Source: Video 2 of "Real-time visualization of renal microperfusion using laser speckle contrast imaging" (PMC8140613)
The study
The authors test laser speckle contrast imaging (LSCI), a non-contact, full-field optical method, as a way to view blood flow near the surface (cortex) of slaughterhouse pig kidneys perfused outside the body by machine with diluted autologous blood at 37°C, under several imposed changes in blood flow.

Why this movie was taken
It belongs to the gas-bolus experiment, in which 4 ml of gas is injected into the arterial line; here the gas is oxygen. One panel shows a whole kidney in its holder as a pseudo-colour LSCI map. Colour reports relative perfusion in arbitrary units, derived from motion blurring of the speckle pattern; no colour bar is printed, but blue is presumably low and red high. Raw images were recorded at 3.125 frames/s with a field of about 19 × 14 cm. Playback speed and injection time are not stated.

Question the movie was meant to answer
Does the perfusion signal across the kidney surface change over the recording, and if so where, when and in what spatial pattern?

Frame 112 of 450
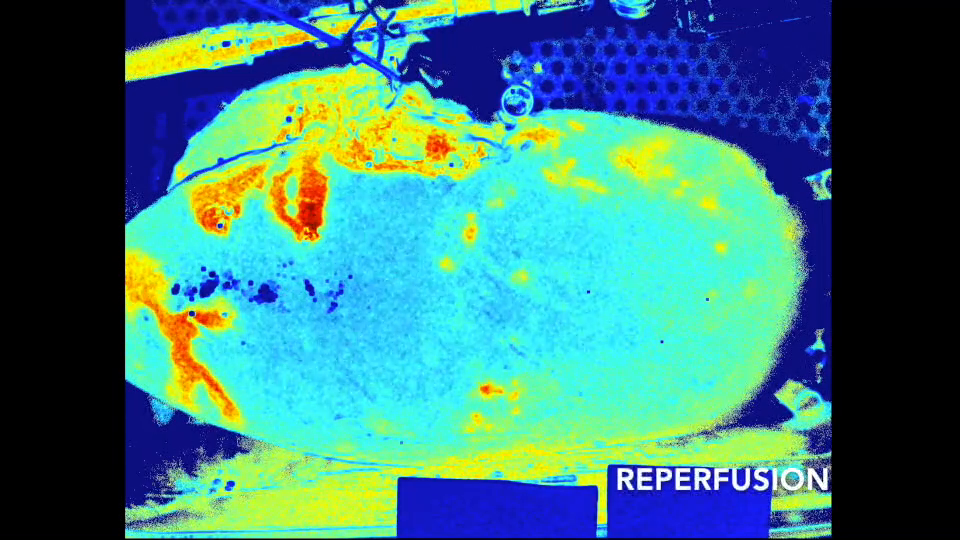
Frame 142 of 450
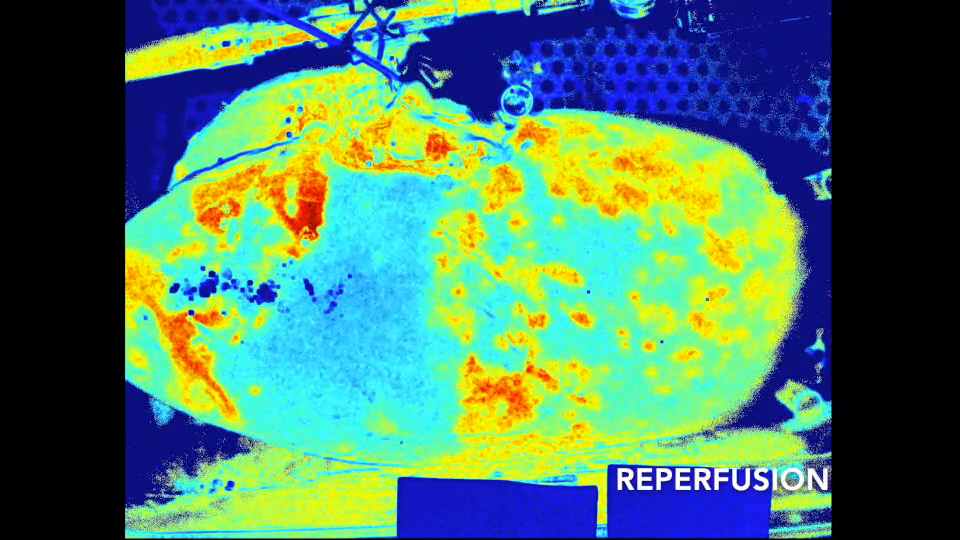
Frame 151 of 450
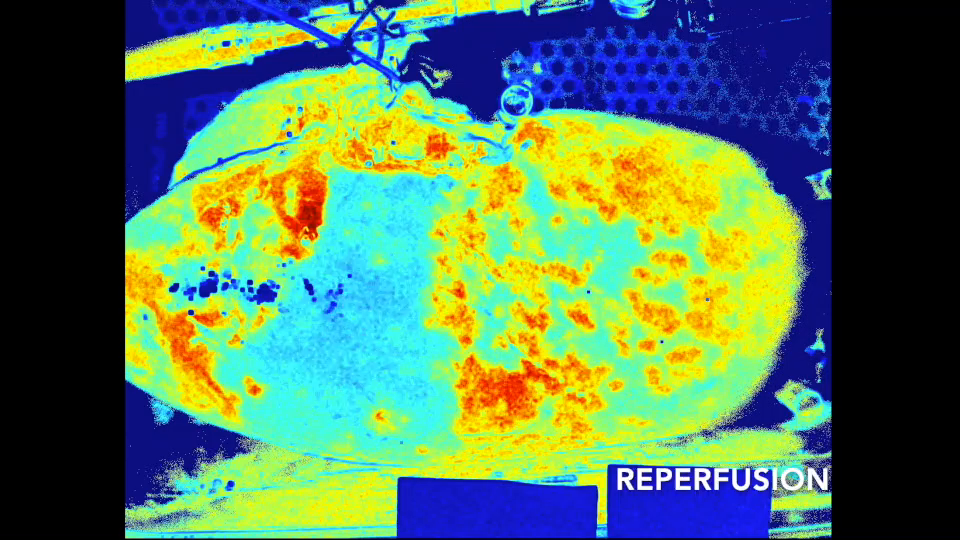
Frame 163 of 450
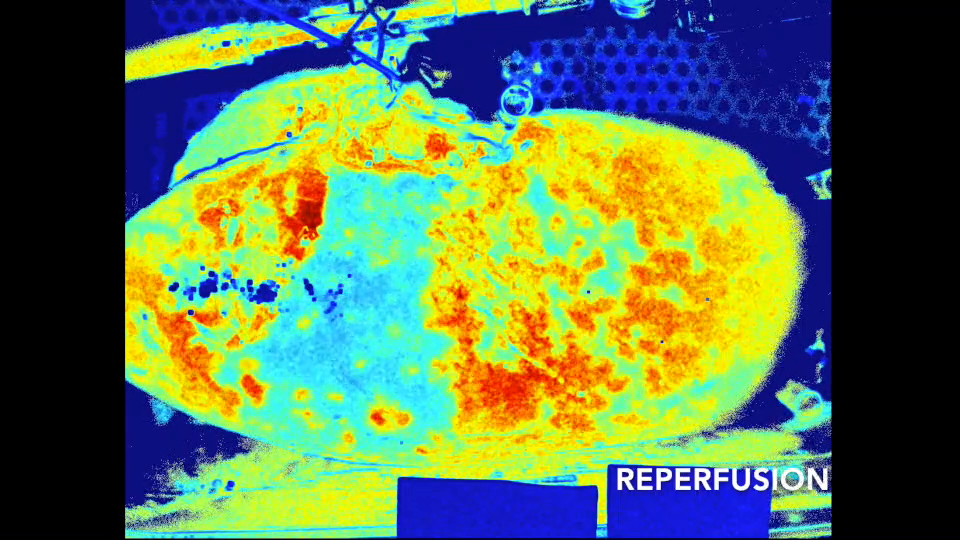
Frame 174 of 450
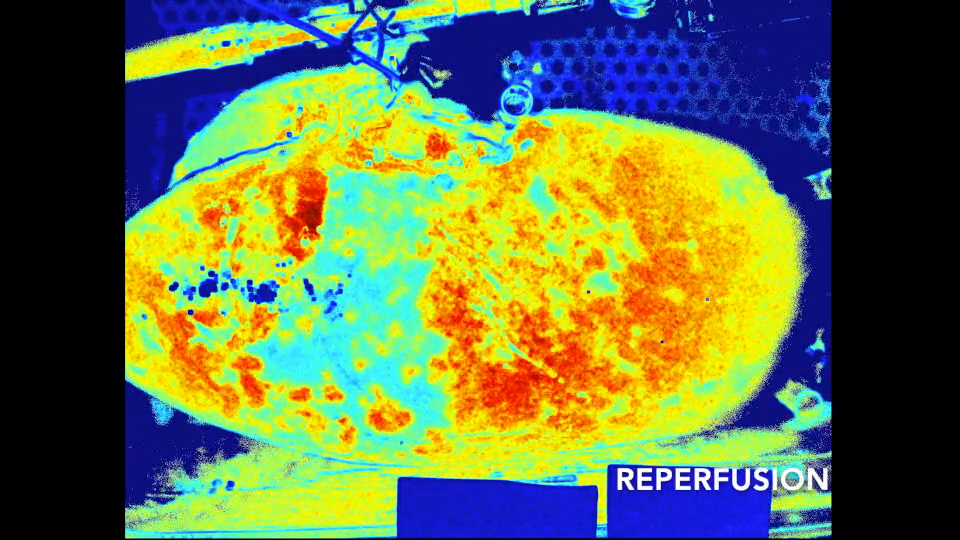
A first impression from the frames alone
Cortex refills as fixed, discrete units that switch on one by one. Seen: small foci light up at fixed sites (frames 103-129), strengthen, widen and fuse, while cortex millimetres away stays near its minimum. No front sweeps out from the hilum. Known: renal arteries are largely end arteries. Inference: each focus is the field of one or a few arcuate or interlobular arteries that reopens at its own time as gas moves on, dissolves or is overcome by pressure. The movie may therefore map functional microvascular units on an intact kidney without dye. Uneven arteriolar opening pressure under weak inflow could look similar.

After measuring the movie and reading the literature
Kidney refills in patches after gas blockage
In one pig kidney, after one oxygen bolus blocked its blood supply, flow returned as scattered millimetre-sized patches that stayed in place and grew together, whereas two gas-free artery reopenings in the paper's other movies refilled the tissue almost all at once.

What is missing comes first. The idea that each bright patch is the field of one small artery needs a repeat bolus, a whole-kidney pump stop and a vascular cast. None is in the files. The evidence here is one bolus in one kidney, so cause and anatomy are inferred.

The pattern itself is real. The signal falls to its low at about frame 98 and recovers by about frame 180. During refill, 53 separate foci arise in the larger pole, then 26 in the mid-kidney. All 53 pole cores stay lit for the next 30 frames, and 43 of 53 keep their peak within about 2 mm; ten move more. For 45 of 53, tissue about 5 mm away is still less than a quarter recovered when the focus appears. Distance from the hilum explains under 2% of refill timing.

Two parts of the first wording are too strong. The foci do not switch: a typical pixel takes roughly 10 s for most of its rise, and foci grow from about 14 to 200 pixels in nine frames. Nor are they shown to be discrete units: basins drawn around them explain at most 27% of the timing, and the same counter finds 24 and 21 'foci' in two gas-free refills, though within one or two sampled frames. It is the staggering, not the patch count, that goes with gas.

Those gas-free refills are the paper's two balloon movies. Video 1 registers to this movie within a fraction of a pixel, so it is almost certainly the same kidney. Both refill within about one sampled step; after gas, the same pole takes 14 comparable steps. Halfway through, gas-free tissue is fairly even, while gas-treated tissue runs from almost unrecovered to full. Both controls reopen one branch quickly, so slow, weak inflow is untested.

Refill order does not follow resting flow. It has weak links to flow during balloon occlusion and to gas-free refill, so a small fixed vascular share is possible. With the paper's faster recovery for soluble gases, local gas clearance is the best explanation. The pole/mid-kidney delay follows the balloon territory's border, though an optical step lies there and the catheter may have steered gas.

The source paper already describes 'small areas of local reperfusion', shows them in Fig. 6, calls them 'growing areas' in Fig. 7 and attributes them to dissolving emboli. Added here are the timing map and the measured gas-free comparison. I score it real, largely explained by its authors, and of modest interest.

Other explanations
1. Uneven arteriolar opening under weak inflow, without gas (~12%). Against: 2 of 2 gas-free refills are near-synchronous; T50 is uncorrelated with baseline and plateau (rho 0.00, 0.03). For: both releases appear to be fast reopenings of one branch, so slow weak inflow is untested; T50 has weak links with Video 1 residual flow (rho 0.11-0.17) and early refill (-0.16, p 0.02), and with its own minimum (-0.31; shared normalisation). A small share set by fixed vascular properties is not excluded.
2. Expansion from few sites rather than many independent fields (~15%). For: isolated births total only 1035 px of a 20,716 px pole. Against: 53 separate births over 45 frames; simulated independent cells also appear to grow, because of blur and slow rise.
3. Display, threshold or optical artefact (<5%). Against: per-pixel normalisation, and the same processing gives no staggered mosaic in 2 of 2 control movies. A static brightness step at the mid-kidney border may sharpen that line.
4. Catheter left in the bifurcation steering gas: possible for the coarse pole/mid delay, not for the millimetre mosaic.

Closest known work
PMC8140613 (source, opened) is the nearest: same movie, same patchy return, same gas-dissolution explanation. Left as new: the timing map, the focus counts and the measured gas-free comparison (1 gas event versus 2 releases).
PMC9113743 (opened, passages): synchronized vessel clusters in rat kidney by laser speckle; functional cortical groups, but from tubuloglomerular oscillations, not embolic refill.
PMC9755276 (opened, passages): LSCI of ex vivo pig kidney, ischemia and motion correction; no gas mosaic in passages read.
PMC10546929 (opened, passages): review; obstruction thresholds of 30-250 micrometres and absorption of bubbles; supports the mechanism, not the kidney pattern.
PMC4162534, PMC10713540: abstracts from search only.

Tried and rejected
- Radial front from hilum, tip or border: rejected.
- Refill order set by resting flow: rejected.
- 'First out, first in': fall time versus T50 rho 0.31 shared a normalisation; with independent steepest-change times 0.05-0.07, within shift null. Rejected.
- Focus count as proof of units: rejected, because the counter also fires in both gas-free movies.
- Sharp-edged units: gradient kurtosis exceeds surrogates (3.6 vs 0.37), but heavy tails do not prove unit borders.
- Video 1 residual tests gave NaN; repeated in a check.
- Searches for kidney gas-embolus refill mosaics found no closer match in titles/abstracts.

